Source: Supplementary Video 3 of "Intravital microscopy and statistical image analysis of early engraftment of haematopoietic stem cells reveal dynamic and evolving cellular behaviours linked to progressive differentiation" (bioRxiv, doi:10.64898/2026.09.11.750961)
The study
The authors inject purified HSCs, or multipotent progenitors, into lethally irradiated mice, film the skull (calvarium) bone marrow of the living, anaesthetised recipients over the following days, and track the transplanted cells and their progeny.

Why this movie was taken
It shows examples of cell behaviour 2 days after HSC transplantation. Two clips apparently run one after the other: first a Flk1-GFP recipient (252 min), then a nestin-GFP recipient (360 min); the printed clock should restart between them. Red/magenta: tdTomato-expressing transplanted HSCs or their progeny. Green: endothelial cells in the Flk1-GFP clip (the caption lists green only as nestin-GFP) and perivascular stromal cells in the nestin-GFP clip. Grey: bone collagen (second harmonic signal). Blue: Cy5-dextran injected into the blood. White arrowheads were added by the authors to point out moments of interest. One frame every 3 min; no scale bar in the frames seen, but the paper gives a field about 283 µm wide.

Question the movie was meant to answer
What do the transplanted cells do over several hours, relative to the labelled surroundings and the field of view?

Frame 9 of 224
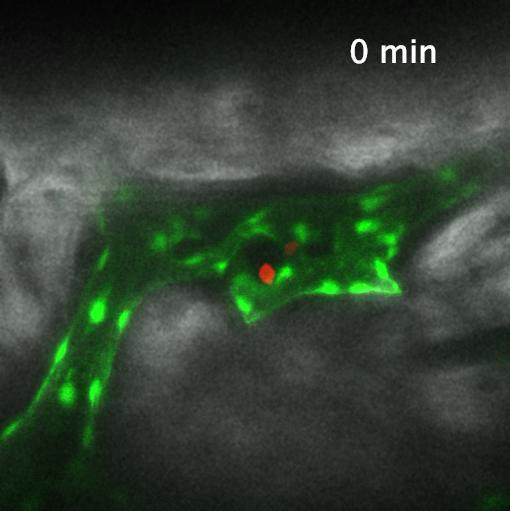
In this irradiated skull marrow, a few transplanted blood-forming cells have to settle among host vessels and rebuild a depleted tissue. Bone, seen by its collagen signal, encloses the marrow cavity, and endothelial cells form the wide, thin-walled sinusoids that run through it. In normal marrow, endothelial and perivascular stromal cells supply factors such as CXCL12 and stem cell factor, which retain HSCs and support their survival. Lethal irradiation kills most host blood-forming cells, and sinusoids dilate within hours and rupture by a day, with recovery under way by day three (PMC8825582), so the donor cells meet an altered niche. The opening title, "Intravasation", says the authors chose this clip because a donor cell goes back into the blood.

At the start, Flk1-GFP endothelium still forms a continuous branching network between the bone surfaces, its bright cell bodies joined by thin walls. Two tdTomato-positive donor-derived cells are present, about 20 µm apart. The brighter, roughly 10 µm across, lies against an endothelial cell body at the edge of an unlabelled gap, perhaps a marrow space or a fat cell. The dimmer one probably lies partly out of the focal plane. Without clear dextran signal, I cannot say whether either is inside or outside a vessel. They may be original HSCs or daughters, and one frame cannot show whether they move.

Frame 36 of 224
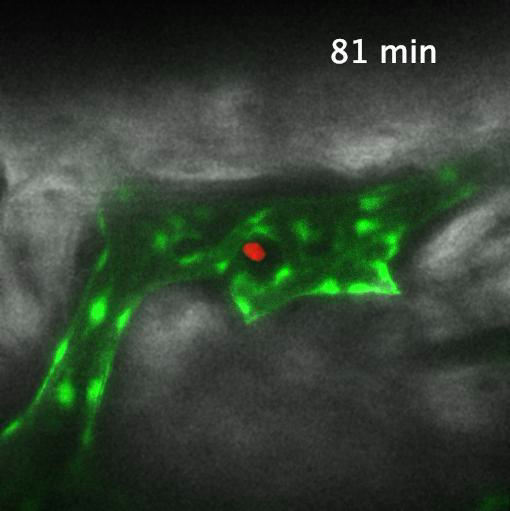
The donor-derived cell is actively migrating, but only locally. By 12 min it stretches to about 18 µm, with a narrow middle and its front reaching into the unlabelled gap. By 27 min it has rounded up inside. Such crawling probably relies on actin-driven protrusion at the front and myosin contraction behind, perhaps guided by CXCL12. Division is less likely, since only one similar-sized cell follows, though a daughter out of focus cannot be excluded. The cell then slows, shuffling a few micrometres at a time across the gap and up to its endothelial edge while changing shape, and ends about 14 µm from its start. The endothelial cells hold position, so tissue drift does not explain this.

The dimmer cell elongates along the far side of the gap at 12 min and is gone by 15 min. It probably moved to another depth; a quick exit into blood remains possible, and sudden death is less likely for a cell that was changing shape one frame earlier.

Correction: the cell's entry makes the gap look more like open marrow space than a fat cell, although overlap in depth could mislead.

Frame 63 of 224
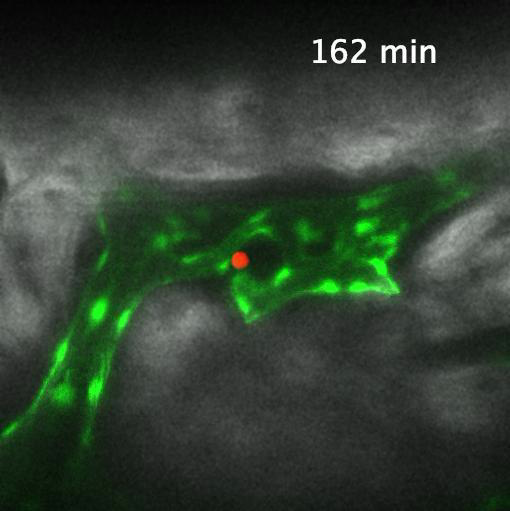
The donor-derived cell keeps probing one small neighbourhood instead of travelling away. Until 120 min it stays in the gap, lengthening and turning while its centre shifts only a few micrometres. It then moves about 9 µm in 15 min to an endothelial cell body at the gap's edge, resembling its contact at the start. Their signals partly overlap at 135 and 150 min, which suggests close contact, though cells stacked in depth would look similar. By 162 min it has backed off about 5 µm and rounded up to roughly 10 µm.

This reversible behaviour suggests a working crawling machinery held by local cues or adhesion, perhaps CXCL12 or integrin binding to VCAM-1; neither is shown. Rounding may mean loss of adhesion or preparation for mitosis, but no division is visible. The dimmer cell has not reappeared.

Correction: the gap keeps its smooth, round outline after the cell leaves, so a fat cell, with the donor cell crawling over its surface, remains possible.

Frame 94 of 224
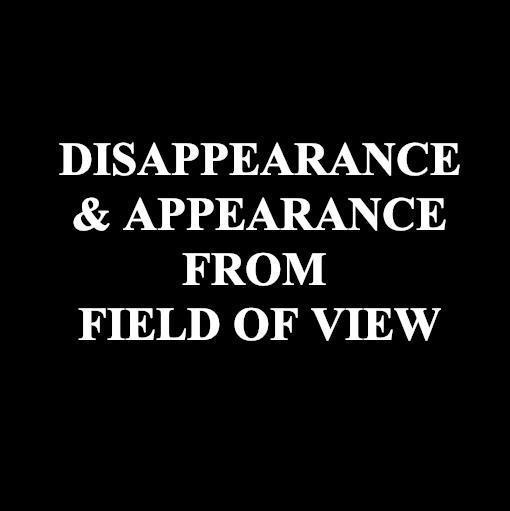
The donor-derived cell leaves its local haunt in one very fast move onto another stretch of endothelium and then vanishes, an event the authors title and arrow as intravasation, entry into the blood. Until 219 min it behaves as before: it presses onto the endothelial cell body at the gap's edge, elongates, rounds up and stretches again, usually shifting only about 1.5 µm per 3 min. Its absence at 183 min lasts one frame, and it is back in the same place at 186 min, so that is probably a lost tdTomato image and not an excursion.

At 222 min that site is empty and a tdTomato-positive cell lies about 26 µm away, overlapping the Flk1-GFP cell bodies on the upper rim of the gap. If it is the same cell, it moved at over 8 µm/min, about 15 times its usual pace, perhaps along the endothelial strip joining the two sites, or partly carried by blood; another cell rising into focus is also possible. The picture is then held still until 243 min for the arrowhead, so it does not show a cell resting there. By 246 min the cell is gone and stays gone to 252 min, while the endothelium is unchanged.

Contact with endothelium, a sudden move and loss fit crossing the vessel wall and being swept away. But no dye marks a lumen and the crossing itself is not seen, so a move in depth could look alike. Rounding was followed by renewed stretching of a single cell, so it did not signal division. The next title card turns to cells disappearing from and appearing in the field.

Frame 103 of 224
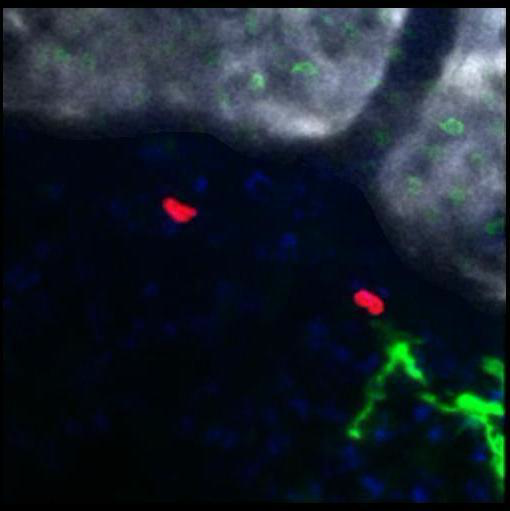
The movie now shows a different irradiated recipient, so these cells do not continue the earlier track. Bone again encloses the marrow, and a channel through it, possibly a vascular canal, opens into the cavity. Nestin-GFP now marks perivascular stromal cells, which in normal marrow are a rich source of CXCL12 and stem cell factor. Only a few are visible here, with long, thin processes that probably follow vessels.

Two elongated tdTomato-positive cells, each about 20 µm long, lie roughly 120 µm apart. One sits within about 5–10 µm of a faint stromal process; the other has no bright stromal cell nearby, so direct contact with one is evidently not needed at this moment. Their stretched shapes suggest crawling, and the two-lobed outline of the first could also be early division; one frame cannot decide.

Dextran forms scattered spots, not filled vessels, probably because it leaked and phagocytes took it up. The ring-like signals inside bone are probably osteocytes or autofluorescence.

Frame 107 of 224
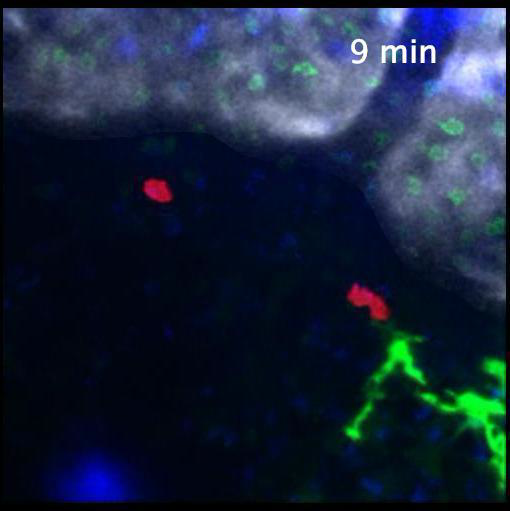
The two donor-derived cells now behave differently: one travels while the other stretches in place. The cell far from stroma shortens, then moves toward the bone in bursts: about 5 µm by 3 min, almost nothing by 6 min, then about 11 µm by 9 min. Bone and stromal cells hold position, so tissue drift does not explain this. Stop-and-go movement probably reflects cycles of protrusion, adhesion and release.

The other cell's centre barely moves, but it lengthens from roughly 20 to nearly 30 µm around a narrow, bent waist, bringing one end to the tip of the stromal process. The cell may be gripping there or probing, though division with a persisting bridge also fits; no separation is visible.

At 9 min dextran floods the bone channel, supporting its identity as a vascular canal. This suggests fresh tracer was injected; any pause for it would make the last burst look too fast. Neither donor cell lies in a visibly filled vessel, though unfilled ones cannot be excluded.

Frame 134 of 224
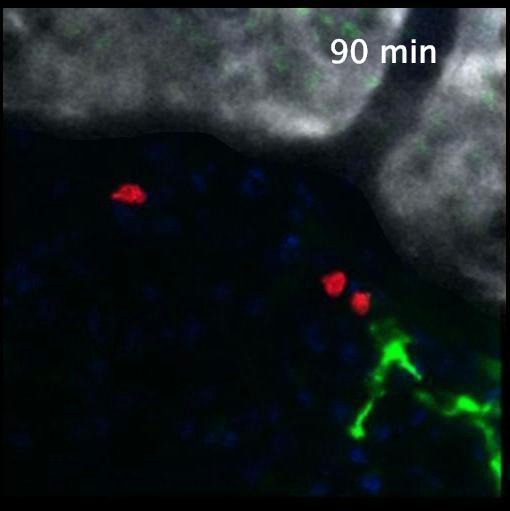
The donor cell beside the stroma has become two separate cells, most likely by finishing a division. The bent, two-lobed body has already split by 12 min into two rounded cells with centres about 14 µm apart, and by 21 min they are about 16 µm apart, each roughly 10 µm across, with no visible bridge. Actomyosin constriction at its waist followed by abscission would explain this, but mitosis itself was not seen, so two touching cells moving apart remain possible. The pair neither disperses nor rejoins, its spacing varying between about 14 and 25 µm. Both cells change shape and edge away from the stroma, the nearer by about 10 µm, mostly before 36 min, so neither is firmly held there.

The distant cell moves about 15 µm by 36 min, mostly early, then stalls while extending and retracting a process, as if probing.

Dextran fades steadily from the bone canal over about an hour, consistent with clearance after an injection, although depth drift may contribute.

Correction: gripping or probing by one stretched cell at the stromal tip now looks less likely.

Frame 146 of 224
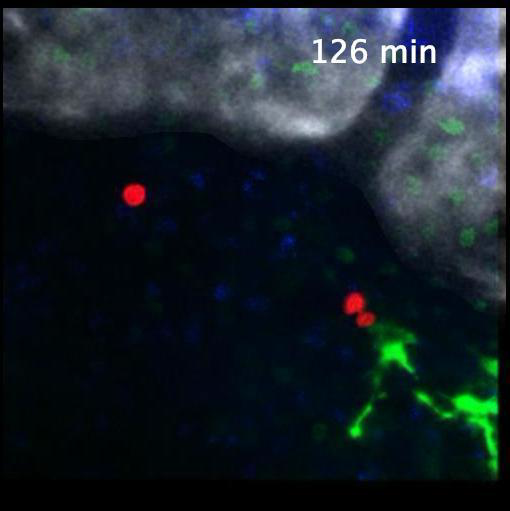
The donor-derived pair comes back together near the stroma, while the distant cell stops probing and rounds up. The paired cells, about 18 µm apart at 90 min, already touch by 93 min and form a two-lobed outline about 30 µm long, which compacts to roughly 20 µm by 120 min as it turns and shifts toward the stromal process. By 126 min a narrow notch parts them again, with centres about 10 µm apart and the nearer cell at the faint stromal tip. Mutual adhesion or a shared local cue could explain this, but the view was repositioned exactly between 90 and 93 min, so that first jump is less secure than the slow compaction after it.

The distant cell retracts its process by 102 min and stays nearly spherical, about 13 µm across, for over 20 min with little displacement. This suits mitotic rounding, though lost adhesion looks alike.

Dextran abruptly refills the bone canal at 126 min, probably from another injection.

Correction: two touching cells can recreate the earlier two-lobed shape, so the inferred division is less certain.

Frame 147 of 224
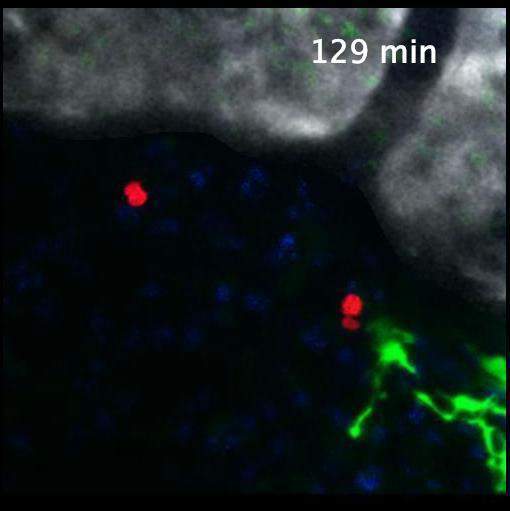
The smaller donor-derived cell lets go of, or at least leaves, the faint stromal tip and swings around its partner, perhaps while also sinking out of the imaged depth. In 3 min its visible centre moves about 9 µm, while the larger cell shifts only about 2 µm and their centres stay about 10 µm apart. The nestin-GFP stromal cell holds position, so sideways drift does not explain this. Keeping the same spacing while pivoting could mean that the two cells adhere to each other more firmly than the smaller one does to the stroma. However, the smaller cell's cross-section also shrinks by about a third, so part of the apparent swing may be a different slice of a cell moving in depth.

The distant cell loses its smooth spherical outline and becomes slightly two-lobed, with shallow notches on opposite sides. This would suit an early cleavage furrow after mitotic rounding, but renewed crawling or blebbing is equally possible until two cells separate.

Correction: the dextran signal in the bone canal disappears within 3 min together with the osteocyte-like signals, just as the view is shifted back, so a brief change in depth or settings explains the 126 min refill better than another injection.

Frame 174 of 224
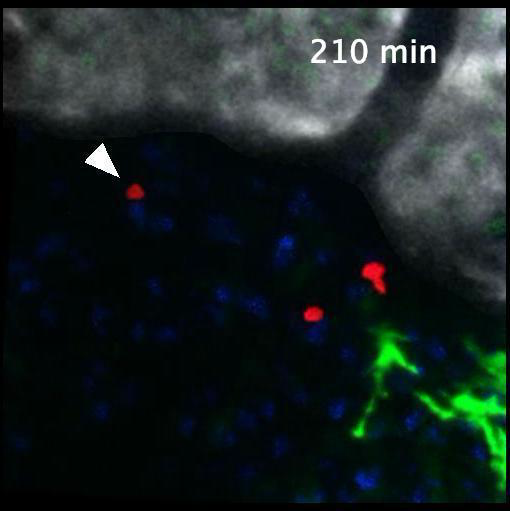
The distant donor-derived cell has most likely completed a division, the clearest case so far. Its roughly 13 µm rounded, notched body stretches into two lobes by 150 min and is two cells, each about 9–11 µm across, by 156 min. That sequence fits mitotic rounding, cleavage and abscission, although chromosomes are unseen and a hidden neighbour cannot be excluded. The presumed daughters stay close, touching and pivoting until 195 min. From 198 min only one remains; it dims, and the authors' arrowhead marks it from 207 min. Its sister probably crawled out of the imaged depth, since bone and stroma look unchanged; overlap, vessel entry or death remain possible.

Near the stroma, the smaller cell is out of sight from 138 to 147 min, and a small cell is visible beside the larger one again at 150 min. The pair then separates: the larger cell moves about 18 µm toward bone between 156 and 159 min, when a small depth change may exaggerate the jump, and creeps on for another 14 µm or so. At 195–201 min it turns back, covering about 15 µm in 6 min, and then extends a roughly 10 µm process. The smaller shifts less, leaving them about 30–40 µm apart.

Correction: any adhesion within that pair was temporary, and because only one cell was visible for about 10 min, the smaller cell's continuity is uncertain.

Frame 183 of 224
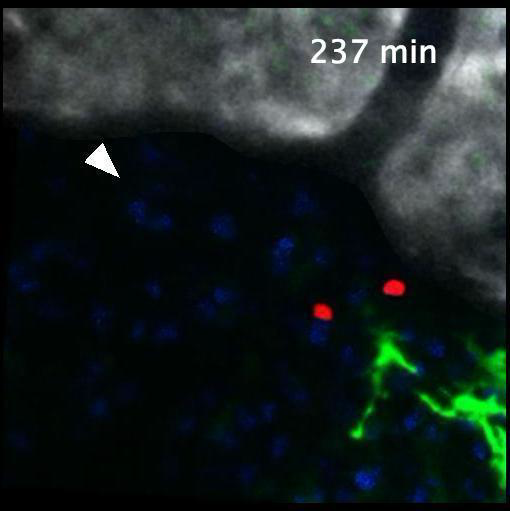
The last visible presumed daughter of the distant cell most likely crawls out of the imaged depth. Its cross-section shrinks from about 10 to 6 µm by 219–225 min, dims, and vanishes between 231 and 237 min, while its centre shifts only a few micrometres sideways. Bone, stroma and the other donor cells stay clear, so a general focus change or bleaching is unlikely. This gradual loss fits movement in depth better than sudden sweeping away by blood flow, but slow vessel entry or death remains possible. It also makes a depth exit more plausible for its sister; leaving the view is not proof of leaving the marrow.

Near the stroma, the larger cell retracts its process within 3 min and rounds up. It creeps about 5 µm until 231 min, then covers about 8 µm in 6 min, another burst of stop-and-go migration. Its former partner moves only about 5 µm, in roughly the same direction. They remain about 40 µm apart, neither visibly touching stroma or dividing.

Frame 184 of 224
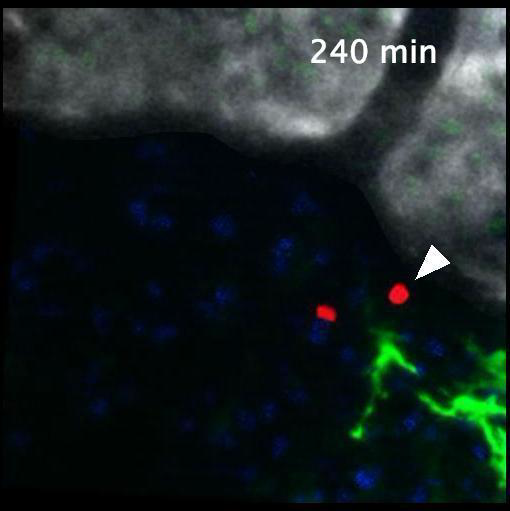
The larger donor-derived cell near the bone rounds up without slowing, and the authors' arrowhead now singles it out. In 3 min its flattened profile, about 13 by 9 µm, becomes nearly circular at about 12 µm, while its centre shifts about 4.5 µm away from bone toward the nestin-GFP cell, as far as in each of the two previous steps. Its edge is still roughly 10 µm short of that cell's faintest extension and about 20 µm from its bright body. Bone and stroma hold still, so the cell itself moves. Greater cortical tension could produce this shape during continued amoeboid crawling. It resembles the distant cell before its presumed division, but that cell stayed put while round, so mitotic rounding fits this moving cell less well; it has also rounded before without dividing, and there is no furrow.

The smaller cell moves only about 2 µm and becomes more angular, staying beside a dextran-containing spot, probably a phagocyte; whether they touch is unclear. The two remain about 42 µm apart, and the lost presumed daughter has not reappeared.

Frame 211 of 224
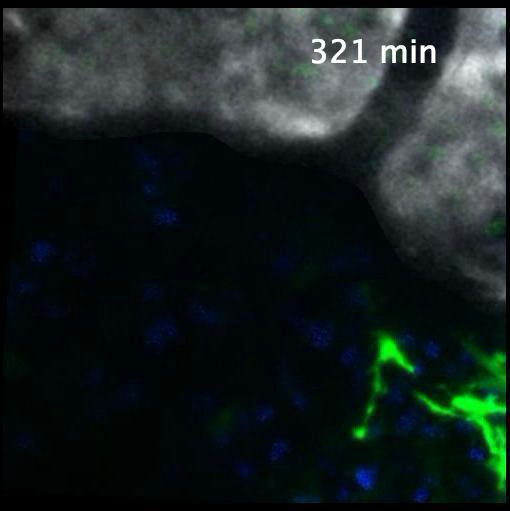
Both remaining donor-derived cells leave the imaged volume, and a tdTomato-positive cell later visits it for about 20 min. The larger cell takes one more step at 243 min, about 6.5 µm toward the nestin-GFP cell with its body stretched, and is gone by 246 min without first shrinking or dimming. So sudden a loss fits a fast move in depth or being carried off by blood better than slow crawling away. The smaller cell extends a short process at 243 min, moves about 7 µm toward the stroma by 255 min, then shrinks from about 10 to 8 µm at 261 min and is absent from 264 min, a more gradual exit in depth. The authors' arrowheads mark both losses.

No donor cell is visible until 297 min, when one appears on the far side of the dextran-containing spot, roughly 20 µm from where the last was seen, again arrowed by the authors. It grows to about 11 µm across by 303 min, drifts about 8 µm, and is gone by 321 min. It could be that cell returning through depth or a newcomer.

Such turnover fits crawling through three-dimensional marrow, with proximity to stroma not enough to hold cells here. Bone and stroma stay clear, although a small depth change may contribute, and entry into blood or death cannot be excluded.

Correction: the larger cell's rounding preceded its disappearance, with no visible division, so mitotic rounding remains unsupported.

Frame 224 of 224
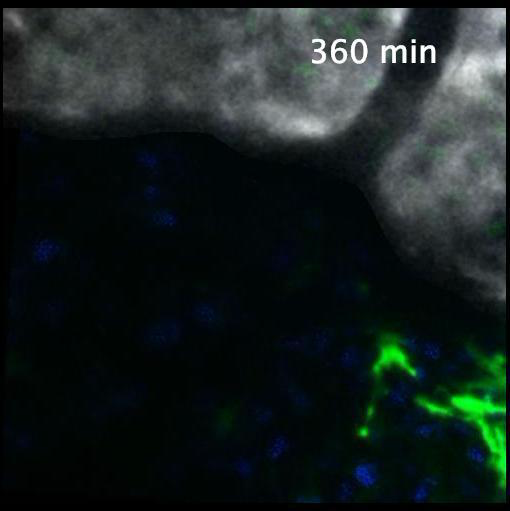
A tdTomato-positive donor cell makes another brief visit near the stroma, then leaves the imaged volume too. The marrow has no visible donor cell from 321 to 333 min. At 336 min a round cell about 9 µm across appears, and by 339 min its edge is roughly 20 µm from the bright nestin-GFP cell; it shifts only a few micrometres by 348 min. It shrinks to about 8 µm at 351 min, under the authors' arrowhead, and is absent from 354 to 360 min. Appearing, shrinking and vanishing with so little sideways travel best fits crawling through depth. It may be the previous visitor, lost only 18 min earlier about 17 µm away, a distance easily covered at the pace seen here, or a newcomer.

The nestin-GFP cell changes outline slightly and the nearby dextran-containing spot dims, so a small depth drift may contribute. No filled vessel is visible here, leaving entry from or exit into blood unresolved, and death is also possible.

Overall, the donor cells in this recipient moved in bursts, probably divided, and did not settle stably beside labelled stroma, though unlabelled niche cells could still guide them.

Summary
In irradiated marrow, transplanted cells must survive, move and multiply among damaged host vessels and stroma. In other work, endothelial and perivascular cells supply retention and survival factors such as CXCL12 and stem cell factor; no such signal was imaged here. In the Flk1-GFP recipient, one tdTomato-positive donor cell crawled and changed shape within about 22 µm of its start until 219 min, repeatedly meeting endothelial cells. At 222 min a cell, probably the same one, lay on endothelium about 26 µm away; after a held picture it was gone by 246 min. The authors call this intravasation, entry into the blood. A dimmer cell was lost by 15 min.

In the nestin-GFP recipient, two donor-derived bodies became up to four cells. One beside stroma was two by 12 min, possibly by division. The distant cell crawled in bursts, rounded from about 102 to 126 min, and was two cells by 156 min, probably its daughters. All were lost from view by 264 min; single cells reappeared at 297–318 and 336–351 min. Crawling in depth best explains most of this turnover.

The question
The movie answers partly. Over hours, donor-derived cells mostly explore locally, punctuated by bursts (frames 82–83, 104–107 and 156–157), and probably divide (frames 146–156). Contacts with labelled endothelium or stroma look brief and reversible; no cell stays at labelled stroma throughout (frames 146–183). One cell moves fast onto endothelium and disappears (frames 82–91), which fits intravasation, but frames 83–90 repeat one image, no dye marks a lumen and the crossing is not seen. Cells also leave and enter the view: both presumed daughters of the distant cell are gone by frame 182, the last two cells are gone by frames 186 and 192, and visitors appear at frames 203–210 and 216–221. Destinations and continuity of identity remain unresolved. Two recipients and a few selected cells cannot show how common these behaviours are.

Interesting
1. The Flk1-GFP cell went from about 0.5 to over 8 µm/min once it left its endothelial contact, then was lost. Repeated probing of endothelium may precede re-entry into blood. Confidence is moderate for vessel entry, low for probing as its cause. Faster volumes with a lumen dye and acute CXCR4 or integrin blockade would test this.

2. The pair near stroma parted by 12 min, touched again at 93–123 min, then separated to about 40 µm. This suggests reversible attachment or a shared local cue. Confidence is low, because the view was repositioned as they rejoined and one cell was out of sight for about 10 min. Membrane reporters and multicolour clonal labels could separate these explanations.

3. The visitor at 297–318 min lay beside a dextran-containing spot, probably a phagocyte, and another donor cell had stayed beside that spot earlier. Marrow macrophages resist irradiation (PMC8825582), so one might offer a temporary stop. Confidence is low; spots are common and overlap can mimic contact. Macrophage reporters, randomised-position controls and macrophage depletion would test it.

